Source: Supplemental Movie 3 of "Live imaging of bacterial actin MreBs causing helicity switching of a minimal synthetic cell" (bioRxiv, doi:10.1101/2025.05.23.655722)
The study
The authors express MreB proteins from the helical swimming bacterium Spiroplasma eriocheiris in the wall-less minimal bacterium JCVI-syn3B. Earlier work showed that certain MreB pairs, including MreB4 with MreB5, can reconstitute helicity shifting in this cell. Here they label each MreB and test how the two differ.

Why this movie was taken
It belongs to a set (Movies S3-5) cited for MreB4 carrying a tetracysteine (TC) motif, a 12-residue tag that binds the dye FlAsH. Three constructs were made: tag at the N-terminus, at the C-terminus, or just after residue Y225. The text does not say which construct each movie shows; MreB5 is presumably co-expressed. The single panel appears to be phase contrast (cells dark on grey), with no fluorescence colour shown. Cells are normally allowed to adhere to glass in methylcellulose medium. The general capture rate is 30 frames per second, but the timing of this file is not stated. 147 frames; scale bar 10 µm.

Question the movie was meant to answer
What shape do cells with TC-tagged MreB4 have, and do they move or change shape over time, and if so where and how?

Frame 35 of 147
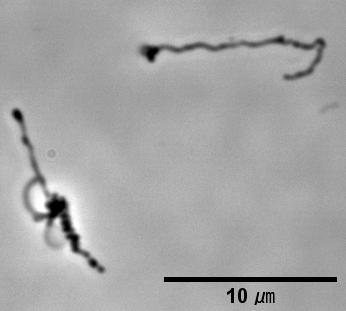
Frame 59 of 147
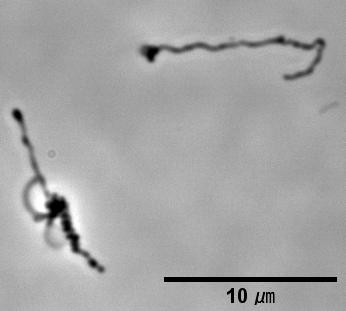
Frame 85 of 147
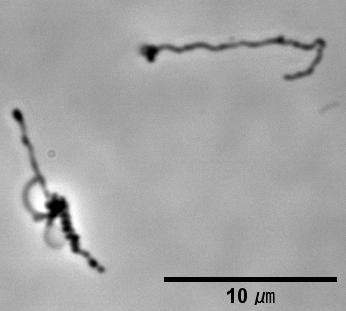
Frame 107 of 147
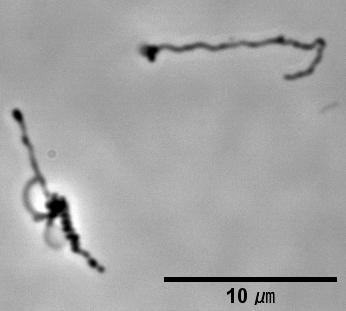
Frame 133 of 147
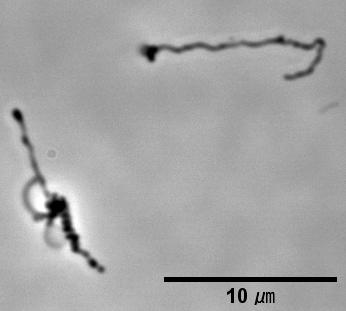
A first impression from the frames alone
The tip reverses its order of shapes but keeps its beat. Most cycles open through a separate spot beside the thread and close through a merged mass. Two cycles, around frames 40-48 and 108-116, run backward, and some retrace their path. The kymograph agrees around frame 111: the dark patch appears abruptly and then fades, whereas several others build and then end abruptly. A rotor reversing at a random point should make one interval unusually short or long, but nearby intervals stay near 7-9 frames. The timer may therefore be separate from the direction of turning, or reversals may occur at one phase such as the compact pause. This resembles a twist oscillator that can choose either handedness more than a simple rotary drive.

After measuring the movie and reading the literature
Beating bacterial cell tip briefly turns backward
In one synthetic bacterial cell, the thick end cycles through the same shapes about every 8 frames and twice runs the whole sequence backward for about one and a half cycles, most simply because a part free to turn reverses its direction, as was already described for related cells.

What could not be tested comes first. There is one focal plane, no stated frame rate, no drug or energy control, and one beating cell. Rotation in depth and an MreB drive are therefore inferences, and nothing here extends beyond this cell.

A wavy thread lies still while the thick body at its left end cycles through compact, spread and intermediate shapes. I asked whether the order of shapes truly reverses, and whether the kept beat excludes a simple rotor.

The reversal is real in the pixels: two clear events in about 17 cycles, plus two ambiguous retraces. Two shape components hold 79% of the variance, at least ten times background in singular value, with an 8.3-frame period. At frames 38-50 and 104-118 the loop runs backward for about 1.4 turns, whichever image region is used. Backward frames use the same shapes as forward frames with nearly opposite local velocity. A noise-driven oscillator produces one such run in 2-6% of simulations but two in at most 0.5%.

The inference fails. A rotor that turns back fits both events (R2 0.86 and about 0.82) far better than a forward-only clock (0.48 and 0.44). The reader's alternative, a timer that runs on while the order flips, does no better than the clock (0.48 and 0.40). A rotor need not disturb the interval: with this body's own shape curve, reversal near phase 0.05 or 0.55 leaves 8.3 frames unchanged, and both returns lie at 0.51-0.55. Nor is the beat exact: the first turn has the shortest midline intervals and the returns have long ones. Against the rotor, the interval at frame 104 shortens less than predicted, and fits around that event are weaker.

The suggestion that reversals prefer one phase is weak. The two clear events cluster (P=0.02), but all four do not (P=0.25).

The best reading is a free cell end that turns, or sweeps a cone, and sometimes turns back. The thread carries no wave locked to the beat, and no spot measured in the other movies shows a similar beat.

The preprint says only that 5 of about 500 cells of this construct moved, without kink propagation; Fig. S2 scores motility as intermediate. The journal version calls it 'repeated winding motion'. Earlier work in the same host already reported free parts of glass-bound cells 'rotating with some reversals' and attributed this to helicity switching. What is left is a timed example in a tagged strain, a new case of known behaviour.

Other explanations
1. Noise-driven two-mode wobble with slipping relative phase (about 15%). For: one such reverse run in 2-6% of simulations, and the same net loop. Against: two runs in at most 0.5%, and near-opposite velocity on the same shapes.
2. Oscillator with a direction-independent timer, the reader's model (about 4%). For: near-normal interval at the 104 turn. Against: fit no better than a forward-only clock. Variants with other symmetry points were not fitted.
3. Undersampling (about 3%). Against: about 8 frames per cycle, and phase slows, turns and retraces adjacent shapes (frames 35-40, 101-107). No faster imaging exists to close this.
4. Obstacle or elastic recoil as the cause of reversing: a mechanical version of the best explanation, untested. Thread-base excursions precede 104 and 130 (frames 102-106, 126-129) but not 38.
5. Drift, duplicated frames or display artefact: excluded.

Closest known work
Nearest: PMC9710875 (passages opened). In syn3B with the Spiroplasma motility gene cluster, cells partly bound to glass had a free part 'rotating with some reversals' (Fig. 1C, movie S2, text only read), attributed to helicity switching; helix rotation 11.6 per second. Same: host, geometry, rotation, reversals. Left as new: the TC-tagged MreB4 construct without kink propagation, and the timing of a full shape cycle through two reversals in one cell.
PMC13310577 (opened): published version of the source; 'repeated winding motion', no direction or reversal.
PMC8432965 (opened): kinks rotate the two sides oppositely and sometimes reverse their travel.
PMC9663586 (opened): kinking without net motility, with irregularly initiated kinks, in Mycoplasma capricolum.
PMC6244147 (opened): variable Spiroplasma motility; no tethered rotation in passages read.

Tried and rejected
A thread wave that reverses with the body: thread displacement not locked to body phase (R2 at most 0.12; window phases inconsistent). Thread-base excursion as a general trigger: absent at frame 38. Separate timer: fits poorly. Phase gating: fails with all four events. Repeats in S1, S4, S5: none in spots measured; 'periods' near 39 frames there sit at the search limit and are not beats. Handedness: the loop's sign is arbitrary, so none is claimed.

